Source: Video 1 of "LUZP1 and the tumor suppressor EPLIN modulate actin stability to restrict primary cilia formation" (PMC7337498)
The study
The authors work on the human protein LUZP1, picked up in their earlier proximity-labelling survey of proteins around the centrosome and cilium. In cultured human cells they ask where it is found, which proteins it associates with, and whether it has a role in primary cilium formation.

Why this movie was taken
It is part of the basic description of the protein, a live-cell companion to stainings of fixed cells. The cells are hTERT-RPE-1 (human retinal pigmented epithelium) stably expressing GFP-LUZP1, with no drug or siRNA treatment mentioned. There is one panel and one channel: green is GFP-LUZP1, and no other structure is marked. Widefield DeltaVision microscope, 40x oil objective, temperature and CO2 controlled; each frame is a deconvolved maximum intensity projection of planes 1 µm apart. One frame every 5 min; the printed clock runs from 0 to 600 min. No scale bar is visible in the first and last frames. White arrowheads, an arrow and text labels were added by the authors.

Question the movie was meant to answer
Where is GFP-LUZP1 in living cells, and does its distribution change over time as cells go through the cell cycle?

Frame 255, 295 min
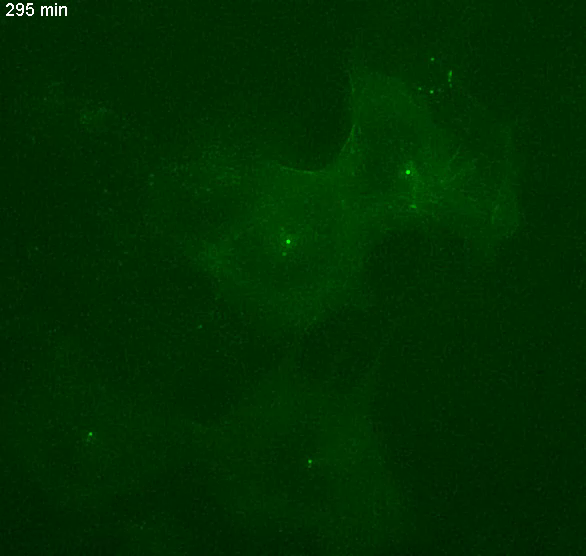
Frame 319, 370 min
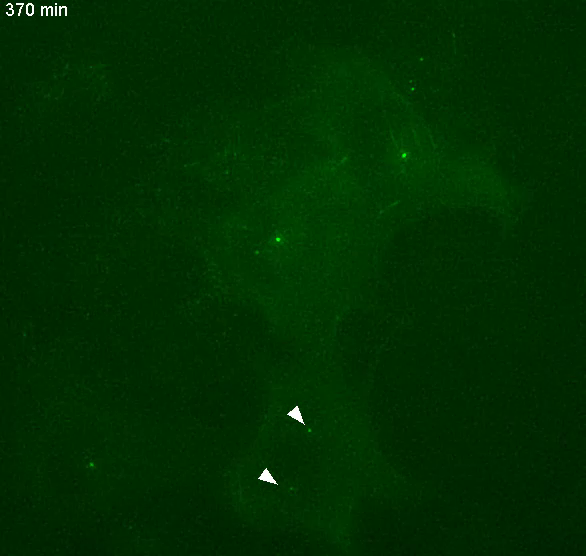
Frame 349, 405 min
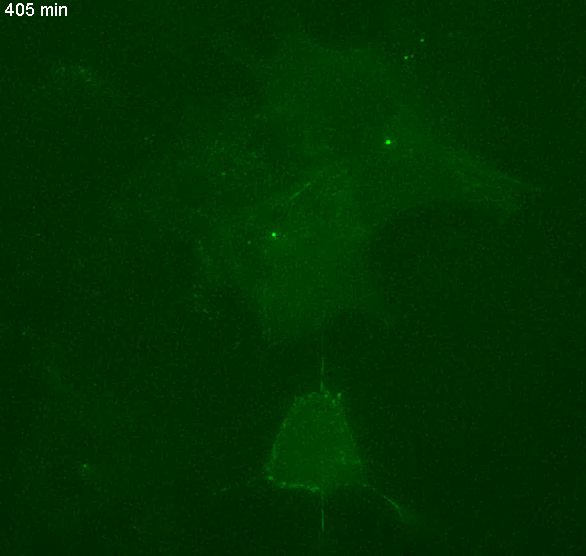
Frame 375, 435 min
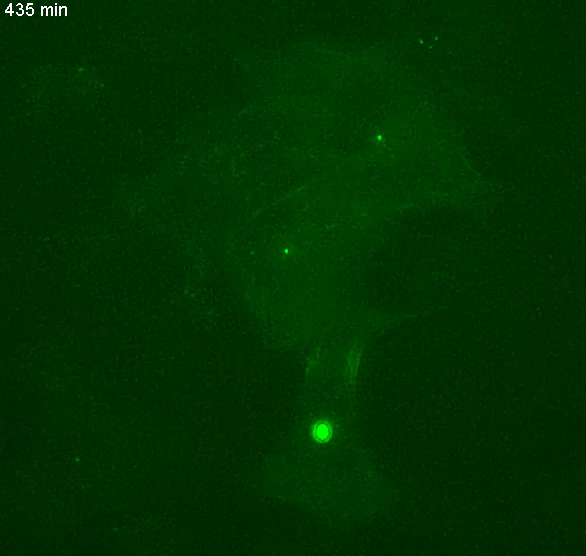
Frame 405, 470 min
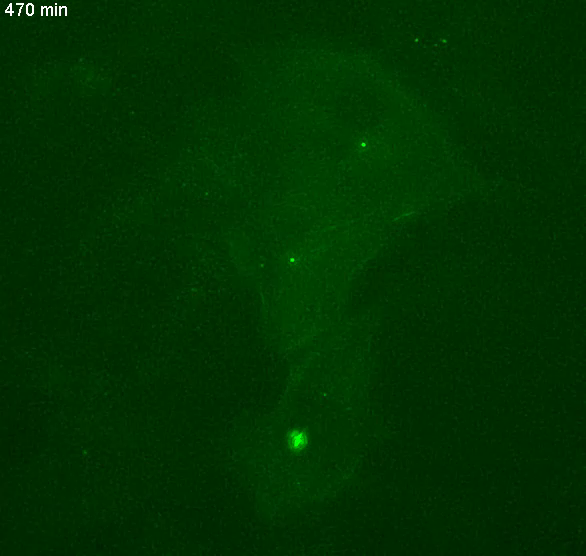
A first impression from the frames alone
Centrosomal LUZP1 starts to fall long before rounding and before the centrosomes visibly part. Seen: the lower-central focus weakens from about 275 min while still single, gains a partner near 340 min and is lost at about 380 min. The lower-left focus weakens from about 370 min while the cell is flat, probably gains a faint partner at 405-455 min and is lost by about 525 min. The upper two centrosomes stay bright, which argues against bleaching. Known from the notes: endogenous LUZP1 is reduced at RPE-1 centrosomes in G2/M. What live imaging adds is a gradual, hours-long decline that begins before separation. Inference: a G2 signal may remove LUZP1 or stop its replacement, rather than nuclear-envelope breakdown ejecting it.

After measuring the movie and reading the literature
A centrosome protein fades before cells divide
In both of the two filmed cells that go on to divide, the fluorescent protein LUZP1 starts to fade from the centrosome roughly two to three hours before the cell rounds up and is gone by mitosis, while in the two neighbours that do not divide it stays mostly bright.

Tests that could not be run come first: there is no reference centriole marker, no G2 marker and no second movie. What follows is seen in four cells of one film.

LUZP1 sits at the centrosome, on actin and at the midbody. In 2 of 2 cells that divide, its centrosomal spot fades before the cell rounds; in 0 of 2 non-dividing neighbours is it lost. After merging repeated frames, the lower-central spot holds near 2300 units, begins to fall at about 260 min (245-270), and is gone by 385 min as the cell rounds. The lower-left spot holds until about 355 min (337-370), halves by about 390, lingers, and disappears at 530 min, 20-30 min before rounding. The onsets are about 100 min apart and spot width does not grow, so lamp and focus are poor explanations.

Several results limit the claim. Summed over both centrosomes, the lower-central signal falls 34% before separation, stays near 1400 until 370 min and then collapses in about 15 min; part of the apparent late fade is splitting. A non-dividing neighbour dropped 26% in 80 min without dividing, so this early loss stands only modestly above ordinary fluctuation. The lower-left fall of 71% is well outside it. The lower-left spot also dipped twice earlier and recovered, not always with a visible partner. Bright spots are clipped at 255, the lower-central one until about 265 min, though a fit ignoring clipped pixels agrees on onset. 'Before the centrosomes part' holds clearly in 1 of 2 cells: in the lower-left cell a partner appears about 20 min after onset, within its uncertainty.

The best reading is that LUZP1 starts to leave the centrosome in flat, pre-mitotic cells and is absent by mitosis. That this is G2, and whether it reflects removal, reduced loading or degradation, is untested. Envelope breakdown does not explain the start of the fall but may explain the last step in the lower-central cell. The two time courses differ, so I claim no common kinetic scheme.

All figures of the source paper were viewed; none plots LUZP1 by time or cell-cycle stage, and the passages read describe only localization. The nearest paper reports reduced LUZP1 at RPE-1 centrosomes after RO-3306, restored by MG132, in fixed cells. Live rootletin leaves centrosomes in late G2 or early mitosis before separation. What remains new is the live timing for LUZP1 in two cells, a modest addition that needs a reference marker and more cells.

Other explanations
1. Splitting of one focus into two. For: explains part of the 340-370 min drop in lower-central and part of the 205-250 min dip in lower-left. Against: summed foci fall 34% before separation (lower-central) and 73% (lower-left). As whole explanation 10%; as contributor near certain.
2. Ordinary fluctuation plus bleaching in dim cells. For: a non-dividing cell drops 26% in 80 min; lower foci drift at -5 %/h from the start. Against: ring signal is flat (44-46 and about 46) during the falls, and the falls end at zero and do not recover. 12% for the early part of lower-central; lower for lower-left.
3. Focus shift or z-truncation. Against: width not growing; projections. For: plane range not given. 7%.
4. Clipping hides equal losses in the upper cells. For: they are clipped. Against: the clip-excluding fit falls about 20% in 600 min. 5%; it leaves onset uncertain.
5. Loss only by nuclear-envelope breakdown. For: fits the last 15 min of lower-central. Against: both falls start more than 1.5 h before rounding. 8%.

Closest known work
Nearest: PMC7363444 (opened): endogenous LUZP1 at RPE-1 centrosomes is reduced after RO-3306 (G2/M) and in G0, scored as % of positive cells in fixed, drug-synchronised cultures; MG132 restores it. Same protein, cell line and direction. Left as new: live timing in unsynchronised cells, with onset before rounding in 2 of 2 cells.
PMC5918241 (opened): live rootletin-meGFP, 17 cells aligned to anaphase; removal begins in late G2 or early mitosis before chromatin condensation and centrosome separation, slow reassembly over about 9 h. Same pattern, different protein, with markers.
PMC8049182 (opened): LUZP1 loss affects division and centriole number; no time course in passages read. PMC11335285 and PMC7809799, opened: nothing on this for the words searched. PMC13094177 (opened): COP1 degrades LUZP1; no centrosome timing seen. PMC4038944 and PMC7044459: abstracts only.

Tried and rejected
A common two-step model (slow, then fast at mitotic entry) was dropped because only lower-central shows a clear terminal collapse from a high level. A thresholded union aperture gave the same trend but drops faint partners. Cytoplasm-normalised ratios were not relied on: background varies across the field (33-49), so dim-cell cytoplasm is only a few grey levels. Automatic peaks at 365-370 min were arrowheads and were replaced by restricted-search values. Lower-central aperture values after about 415 min are furrow/midbody and were discarded. Whole-cell totals were not attempted because maximum projections do not conserve intensity.

